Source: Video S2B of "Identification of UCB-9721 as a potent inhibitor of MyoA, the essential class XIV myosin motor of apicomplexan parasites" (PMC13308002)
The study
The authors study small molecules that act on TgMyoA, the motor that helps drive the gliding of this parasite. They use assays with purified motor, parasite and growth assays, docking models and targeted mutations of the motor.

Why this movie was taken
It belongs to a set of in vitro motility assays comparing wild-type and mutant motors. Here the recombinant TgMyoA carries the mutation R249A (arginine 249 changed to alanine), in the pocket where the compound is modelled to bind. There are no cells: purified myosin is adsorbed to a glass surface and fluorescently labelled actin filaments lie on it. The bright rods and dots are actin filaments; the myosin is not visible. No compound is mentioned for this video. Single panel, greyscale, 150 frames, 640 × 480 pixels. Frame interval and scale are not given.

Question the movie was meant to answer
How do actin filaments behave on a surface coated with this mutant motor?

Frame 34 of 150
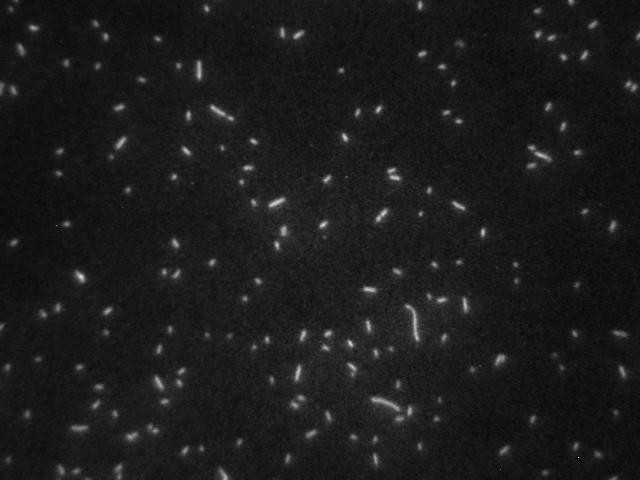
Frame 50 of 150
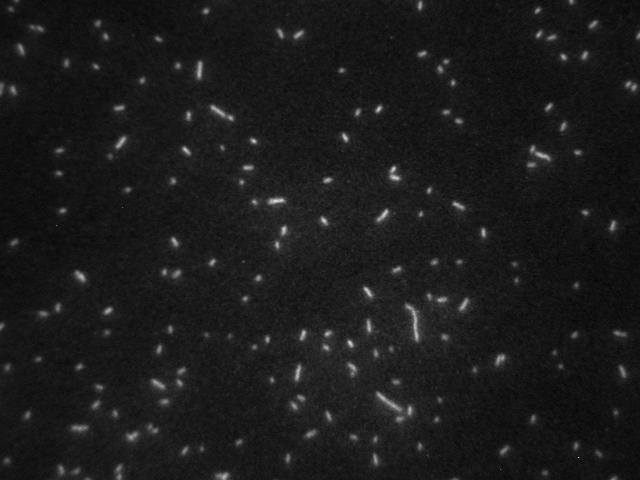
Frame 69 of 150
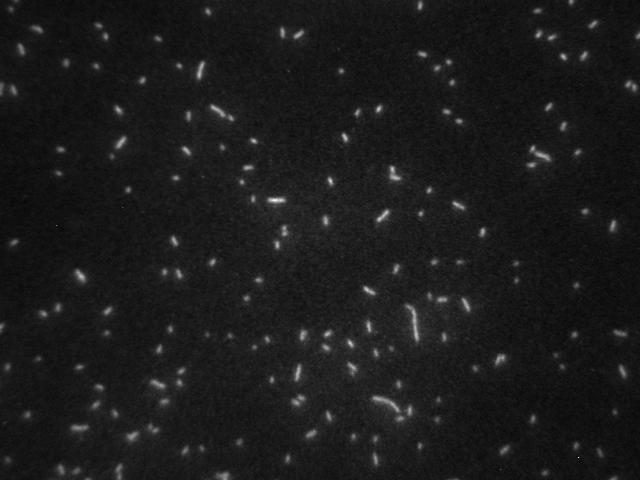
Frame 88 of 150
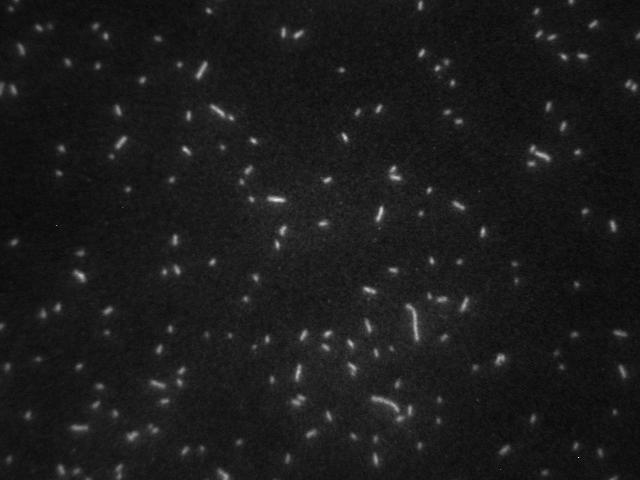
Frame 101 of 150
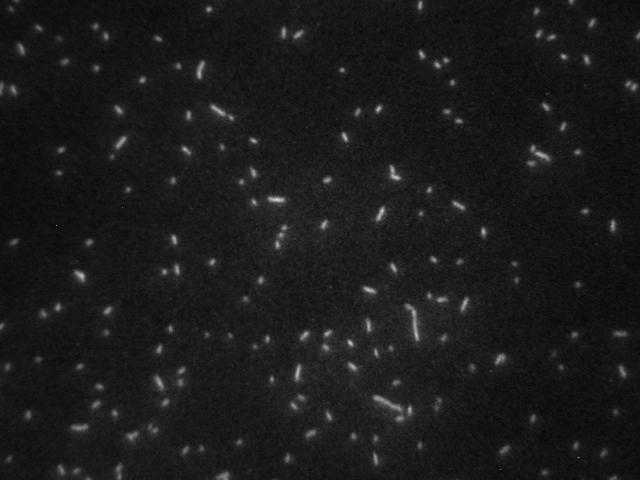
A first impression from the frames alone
Filaments that move often come to rest against another filament. Several of the few relocations noted end beside other actin: the upper-right hop (28-50), the left filament that lifted and landed by a bright rod (82), the dot that hopped next to a neighbour (99-101), the bowed filament whose end stops against an upright rod (about 115) and the upper-right pair that lines up (134). The short filament up and left of the hooked one is a counterexample, since it settles alone. If the excess is real, landing sites are not random: sticky or motor-rich patches may hold several filaments, a crowding agent may favour bundling, or inactive heads may bridge filaments. The sample is small and noticing neighbours is prone to bias.

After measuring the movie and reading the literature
No proven tendency to land beside other filaments
On glass coated with a dead parasite motor, two of the six actin filaments that hopped to a new place ended touching another filament, which this small sample cannot tell from chance.

Two of six filaments that changed place ended touching other actin, or three of seven with the bowed filament. About 0.9-1.0 and 1.7 would be expected from hops of the same length in random directions (P about 0.2). That does not support a rule, and the decisive tests (no crowding agent, lower density, a second R249A movie) cannot be run here.

Purified R249A motor does not slide actin, and most filaments stay put: median displacement of 149 long tracks is 1.0 px, with little drift. Three contacts are real. An upper-right filament hops beside a neighbour at frames 28-50 and joins it end to end from 134. A small filament hops at 99-106 and stays joined to its neighbour to the end. The bowed filament's tip reaches an upright rod by about 110, having started 7.6 px away.

The rest of the list fails. The left filament said to land by a bright rod came down 19 px away and wandered to 40 px. The line-up at 134 is the first pair again. Two uncounted movers ended farther from their neighbours.

Mean landing gap was 17.6 px against 18.0 px expected (p=0.46); final positions gave p=0.69. Sixteen of 32 shifting filaments ended closer. Filaments are not clustered overall. The four other movies, with active motors, show no excess of stops near actin in 4-16 stops each.

Some results lean the other way. The 99-106 hop alone has p=0.017 uncorrected. Merges exceed splits 13 to 10. Brightness peaks with a neighbour within 14 px rise from 26.0 to 32.2 between the first and last five windows, although object pairs within 4 px end near their starting number. Seven events would miss a true 50% contact rate half the time. I therefore put chance plus selective noticing at about 70%.

What is seen is where filaments land. Why they let go, and why two pairs stayed joined, is untested. Methylcellulose bundles actin and is used at 0.5% in a related assay, so sticking after a chance meeting is the main rival; I found no methylcellulose concentration for this assay in the passages read. The source paper text I read and Figures 2, 5 and 6 do not report landing sites; the legend gives only 0.0 um/s. The finding is ordinary.

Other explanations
Crowding agent makes filaments stick once they meet, about 20%. For: both hop contacts persist (about 16 frames as a joined rod, about 45 frames); the mild rise in close peaks; 0.5% methylcellulose is used in a related PfMyoA assay, and methylcellulose bundles actin above 0.2% at 9.5 uM actin. Against: no excess of landings; pairs with gaps of 4 px or less fall back to near their starting number; the passages I read give no methylcellulose concentration for this assay. Needed test: no crowding agent and lower density; cannot be run on these files.

Motor-rich or sticky patches, about 5%. Predicts clustering and short landing gaps; neither is seen. Motor is invisible, so not directly tested.

Inactive heads bridging filaments, about 4%. No direct test possible.

Drift, repeated frames or tracking artefact, about 1% for the three contacts: registration is steady and crops show them.

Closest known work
Nearest: PMC2443286 (opened passages): methylcellulose above 0.2% gathers actin into bundles. Same: filament association without a specific bundler, if this buffer contains it. Differs: bulk 9.5 uM actin, no motor surface, no landing statistics. Left as new: nothing established.
PMC5702669 (opened passages): PfMyoA motility with 0.5% methylcellulose to prevent filaments diffusing away. Same: related motor and assay. Differs: active motor; no landing analysis in passages read.
PMC10185354 (opened passages): earlier TgMyoA assay, 10 frames/s. No landing analysis in passages read.
PMC5524339 (opened passages): poorly motile Dictyostelium mutant; filaments stop or dissociate. Differs: mixed motors, contacts not measured in passages read.
PMC5489493 (opened passages): collisions align gliding actin at high density; binary collisions too weak in the dilute regime. Differs: active gliding, far denser.

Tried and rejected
Tests needed: landing gaps against random placement (run), all-track change in gap, build-up of contacts over time (mixed), other movies (weak). Not possible: no crowding agent, lower density, second R249A movie.
Track breaks gave false new filaments; crops resolved them. Merge and split counts mostly come from pivoting neighbours, so they are weak evidence either way. The first cross-movie script failed and was rerun. Uniform placement as a second null gave mean ranks of 0.53-0.57. Tolerances of 6-12 px gave P=0.125-0.58. Events were picked from tracks shifting more than about 8 px plus broken tracks checked by eye, so selection was not fully blind.

